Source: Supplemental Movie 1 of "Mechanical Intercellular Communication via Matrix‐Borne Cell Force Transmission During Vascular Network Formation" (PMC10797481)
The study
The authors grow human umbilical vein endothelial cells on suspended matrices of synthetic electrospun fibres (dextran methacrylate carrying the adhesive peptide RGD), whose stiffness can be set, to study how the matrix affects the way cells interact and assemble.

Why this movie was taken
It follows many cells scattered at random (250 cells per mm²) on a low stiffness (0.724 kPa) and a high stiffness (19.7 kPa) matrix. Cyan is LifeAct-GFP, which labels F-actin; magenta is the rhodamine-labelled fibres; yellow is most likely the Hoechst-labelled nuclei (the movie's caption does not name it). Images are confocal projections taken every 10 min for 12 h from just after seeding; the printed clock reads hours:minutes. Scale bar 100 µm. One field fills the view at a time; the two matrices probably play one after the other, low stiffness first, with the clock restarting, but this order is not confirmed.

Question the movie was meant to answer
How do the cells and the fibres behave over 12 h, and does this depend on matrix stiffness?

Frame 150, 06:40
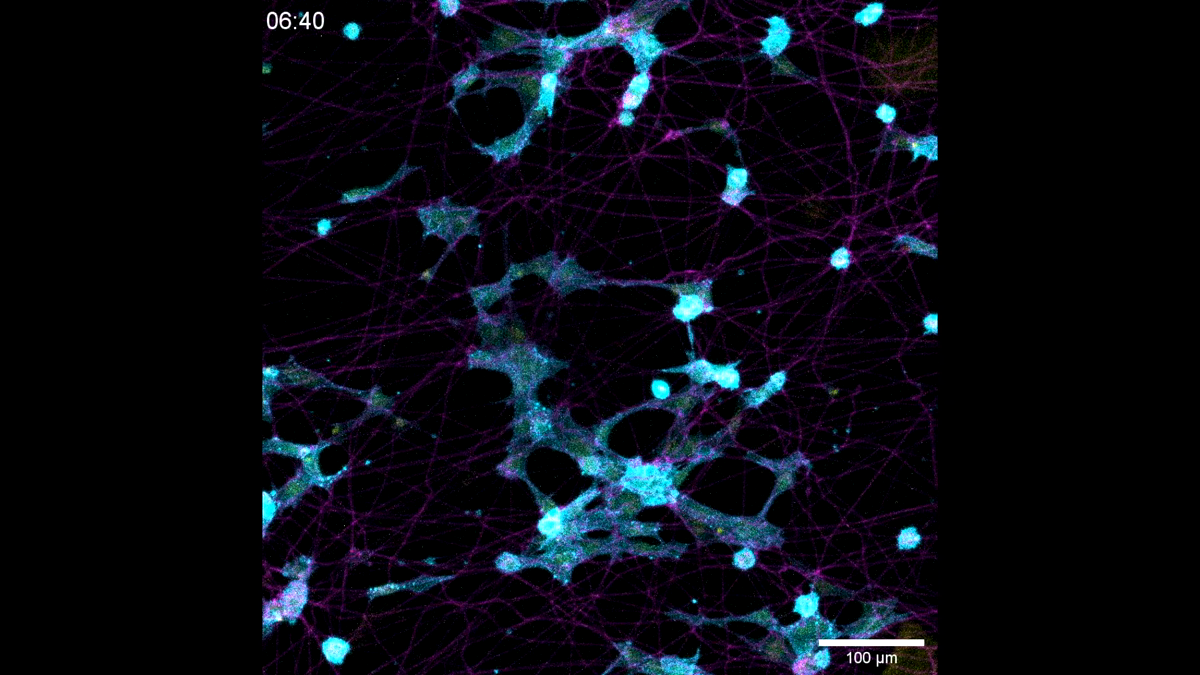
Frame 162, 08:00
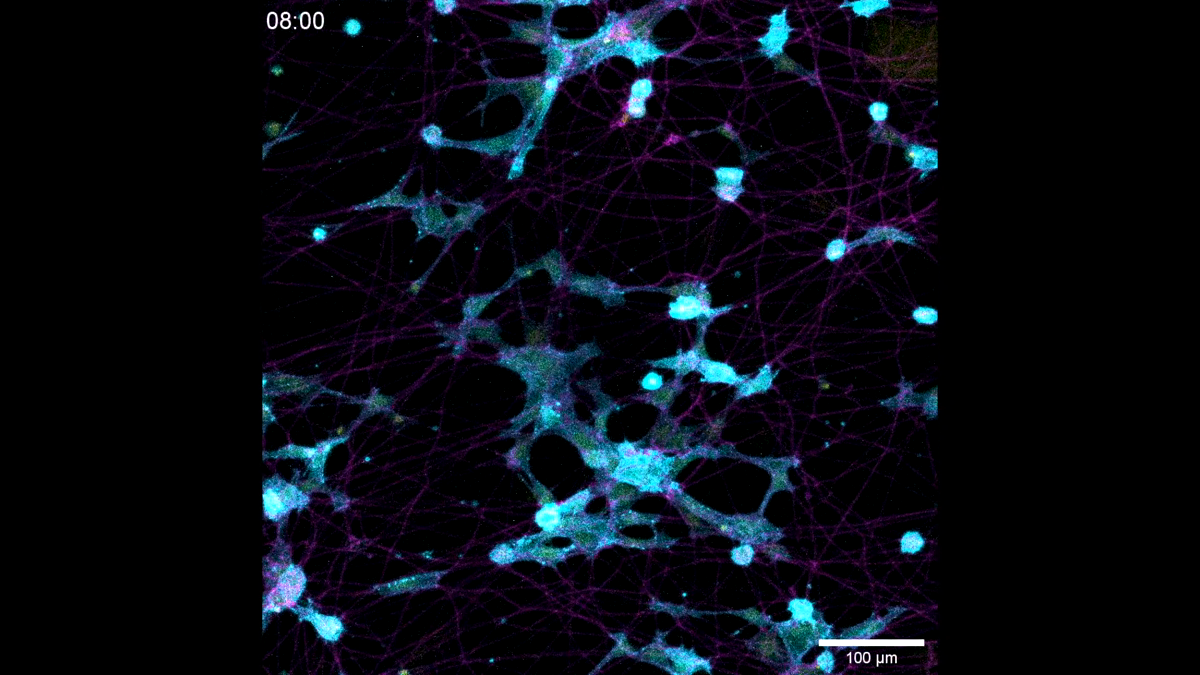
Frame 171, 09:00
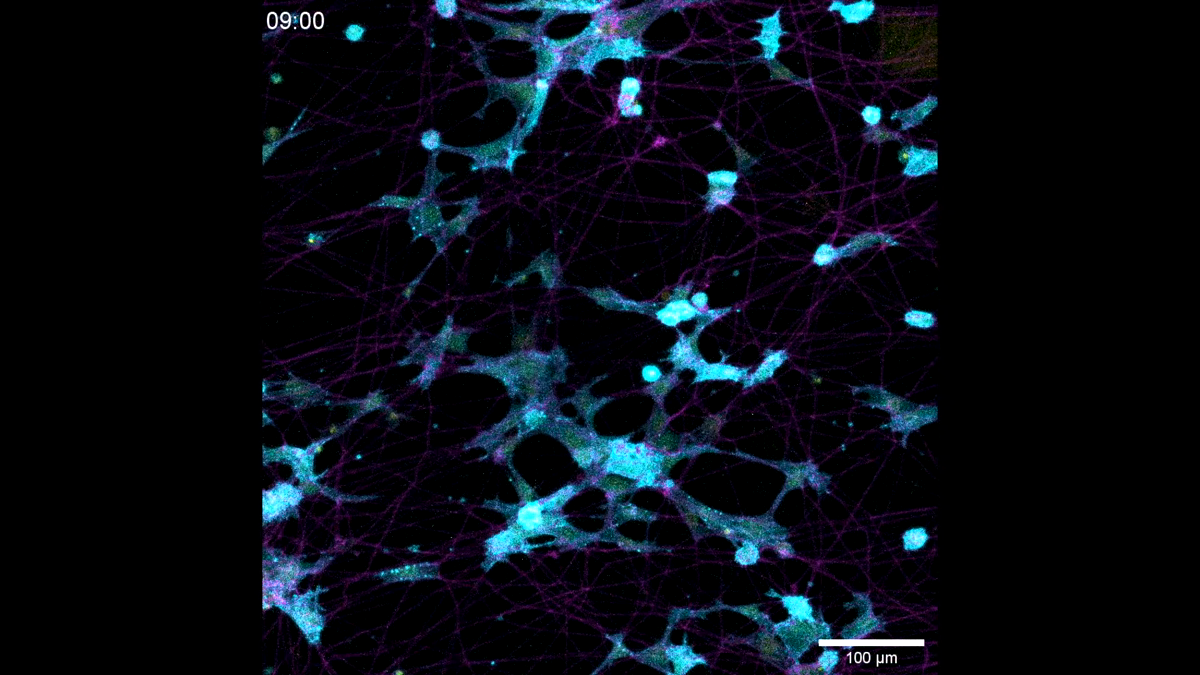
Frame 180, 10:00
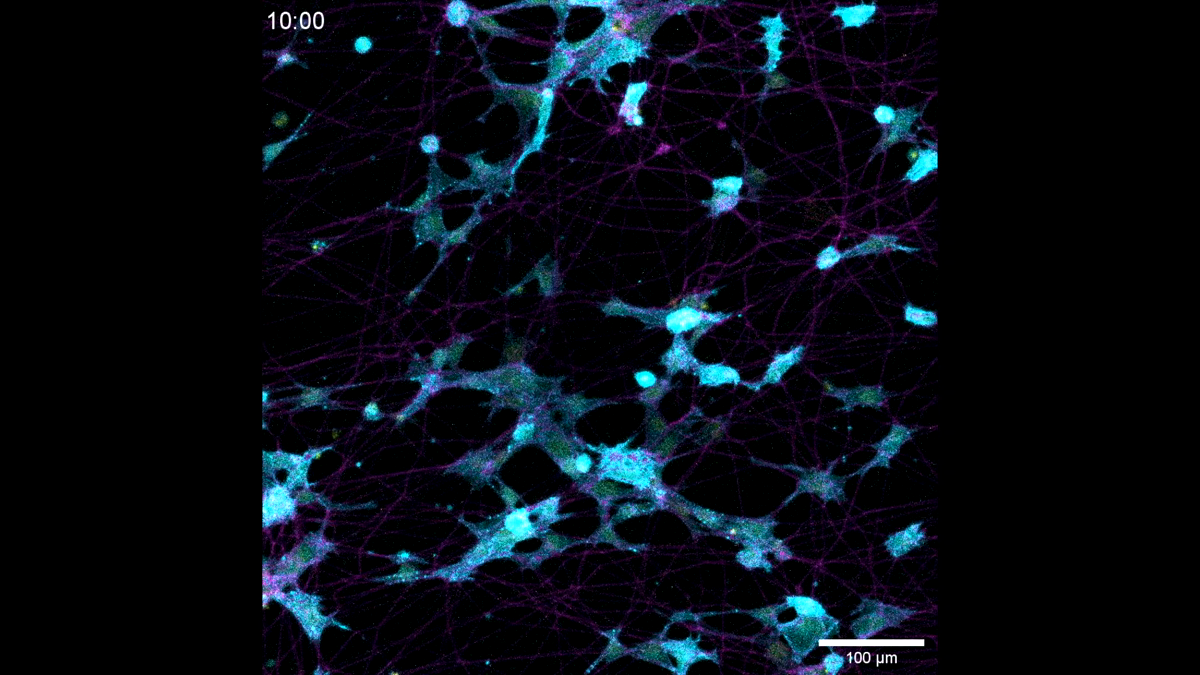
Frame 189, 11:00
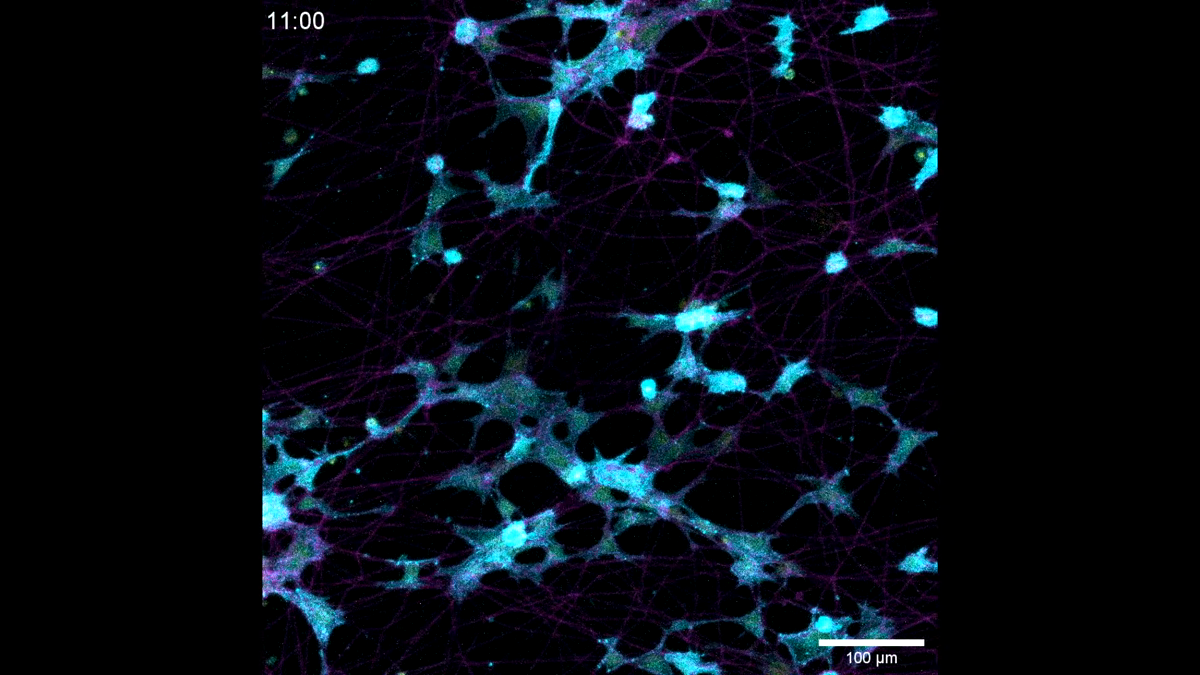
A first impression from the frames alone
A knot of gathered fibres stays in place with little or no cell on it, suggesting permanent matrix remodelling. Seen: a small, dense rhodamine node with fibres running into it stays at nearly the same place from about 06:40 to 11:30. It carries little LifeAct, although a thin rhodamine-rich cell lay there earlier (about 03:40-05:40) and a dim cell lies beside it later. Inference: the cell may have moved off or died, leaving fibres that did not spring back. The soft mesh would then be plastic, with bundled or stuck fibres, and could keep a record of past pulling that guides later cells. The notes treat gathering as something that lasts only while cells pull.

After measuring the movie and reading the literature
Departing cell leaves two knots of gathered fibres
On a soft fibre mesh one blood-vessel cell bunched fibres into two knots and crawled away, and both knots stayed bunched for the 2-4 hours left in the movie, although fibres at another vacated site loosened.

What cannot be tested comes first. The movie has no lysis, contractility block or membrane label, so it cannot show that the knots are permanent, wholly free of cell material, or caused by traction. It also cannot show that they guide later cells; a single protrusion touches one knot near 11:30.

The reader's knot is nevertheless real. A rounded endothelial cell already sits on it (K1) at the start. The cell stretches to the upper right and bunches a second knot (K2) where early frames show only crossing fibres. Its nucleus then moves off both. The tail leaves K1 at about 8:20 and K2 at about 9:40. So the cell did not die: it walked away.

Afterwards the LifeAct-to-rhodamine ratio on both knots lies within the range of cell-free bright fibres, K1 near the top. A small remnant of membrane or adhesions remains possible. After correction for field dimming, about 90% of each knot's rhodamine is still present at 12:00, 2-4 hours later. Meanwhile the mesh recoiled: the knots moved about 10 µm apart when the first tail let go. In this one event, wide displacement partly sprang back and tight bunching did not.

This should not be generalised. Of nine dense fibre spots under cells at 2:53, two ended bare and dense, both from this one cell. One other vacated spot clearly loosened; the rest were re-covered, ambiguous or never vacated. In the single-cell soft movie a patch left behind also loosened or shifted, and a cell leaving its site in the dense matrix left no clear knot. The stiff field has nothing as prominent relative to its own brightness, but its fibre crossings score as high in absolute terms, so that control is weaker than it looks. A possible third knot was dropped for the same reason.

I found no mention of persistence after departure in the source paper's passages, Figs 1-3, or Figs S1-S2 and S5-S8. The main idea is known for this very material: the same laboratory found little fibre recovery after lysing endothelial cells on DexMA matrices, suggested secreted fibronectin as one reason, and reseeded pre-organised matrices (PMC6327038). They also described recoil after trailing adhesions fail (PMC6414652). What is left is a live, drug-free example from one cell. Lysing or relaxing cells at set times, with a membrane dye and bead tracking, would show how often tight knots hold and why others loosen.

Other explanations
1. Fabrication bead: against for K2, which appears on bare fibres at 1:20-1:50; open for K1, already under a cell at 00:00 (about 7% for K1).
2. Dim cell or nucleus still on the knot: against, LifeAct ratio in the bare-fibre range and nucleus seen leaving. About 3%.
3. Left-over membrane or adhesions holding the fibres: K1's ratio is near the top of the bare range and a particle lay at K2 early on; cannot be excluded. About 20% as a contributor.
4. Knot held only by tension from neighbours through the mesh: neighbours still pull; no relaxation test exists. About 10%.
5. Ordinary fibre crossing: stiff crossings reach a similar absolute score; against, K2 formed during the movie and both stand out about 1.8 times more relative to their field. About 4%.
6. Cell death leaving debris: against, the cell walks on. About 1%.
7. Crosstalk, drift or dimming: checked against bare fibres, local fibre patches and field brightness. About 2%.

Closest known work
PMC6327038 (Davidson 2019, opened by passages; nearest): same DexMA fibres and endothelial cells. After lysis there is 'limited recovery of fibers' and reorganisation is 'permanent'; secreted fibronectin is proposed; pre-organised matrices were reseeded. Differs: whole networks, chemical lysis, end point. Left as new: a live, drug-free departure of one cell with local bunching and recoil in one event. Its figures were not viewed.
PMC6414652 (Wang 2019, opened by passages): same laboratory; trailing adhesion failure gives matrix recoil in deformable fibres. The passages do not describe bare knots.
PMC5635002 (opened by passages): collagen bundles persist after cytochalasin D, more so with longer maturation. Different material.
PMC6472805, PMC8115695, PMC10721650, PMC8257581: abstract openings only.

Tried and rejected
Defect (rejected for K2 only). Hidden cell and death (rejected). Drift and dimming (corrected). K3 as a third knot (dropped: barely above stiff crossings). Stiff field as a clean zero (weakened: depends on normalisation to field brightness). Generality across vacated sites (not supported: spot 5 and the Movie 2 patch loosened). Guidance of later cells (one contact, untestable here).

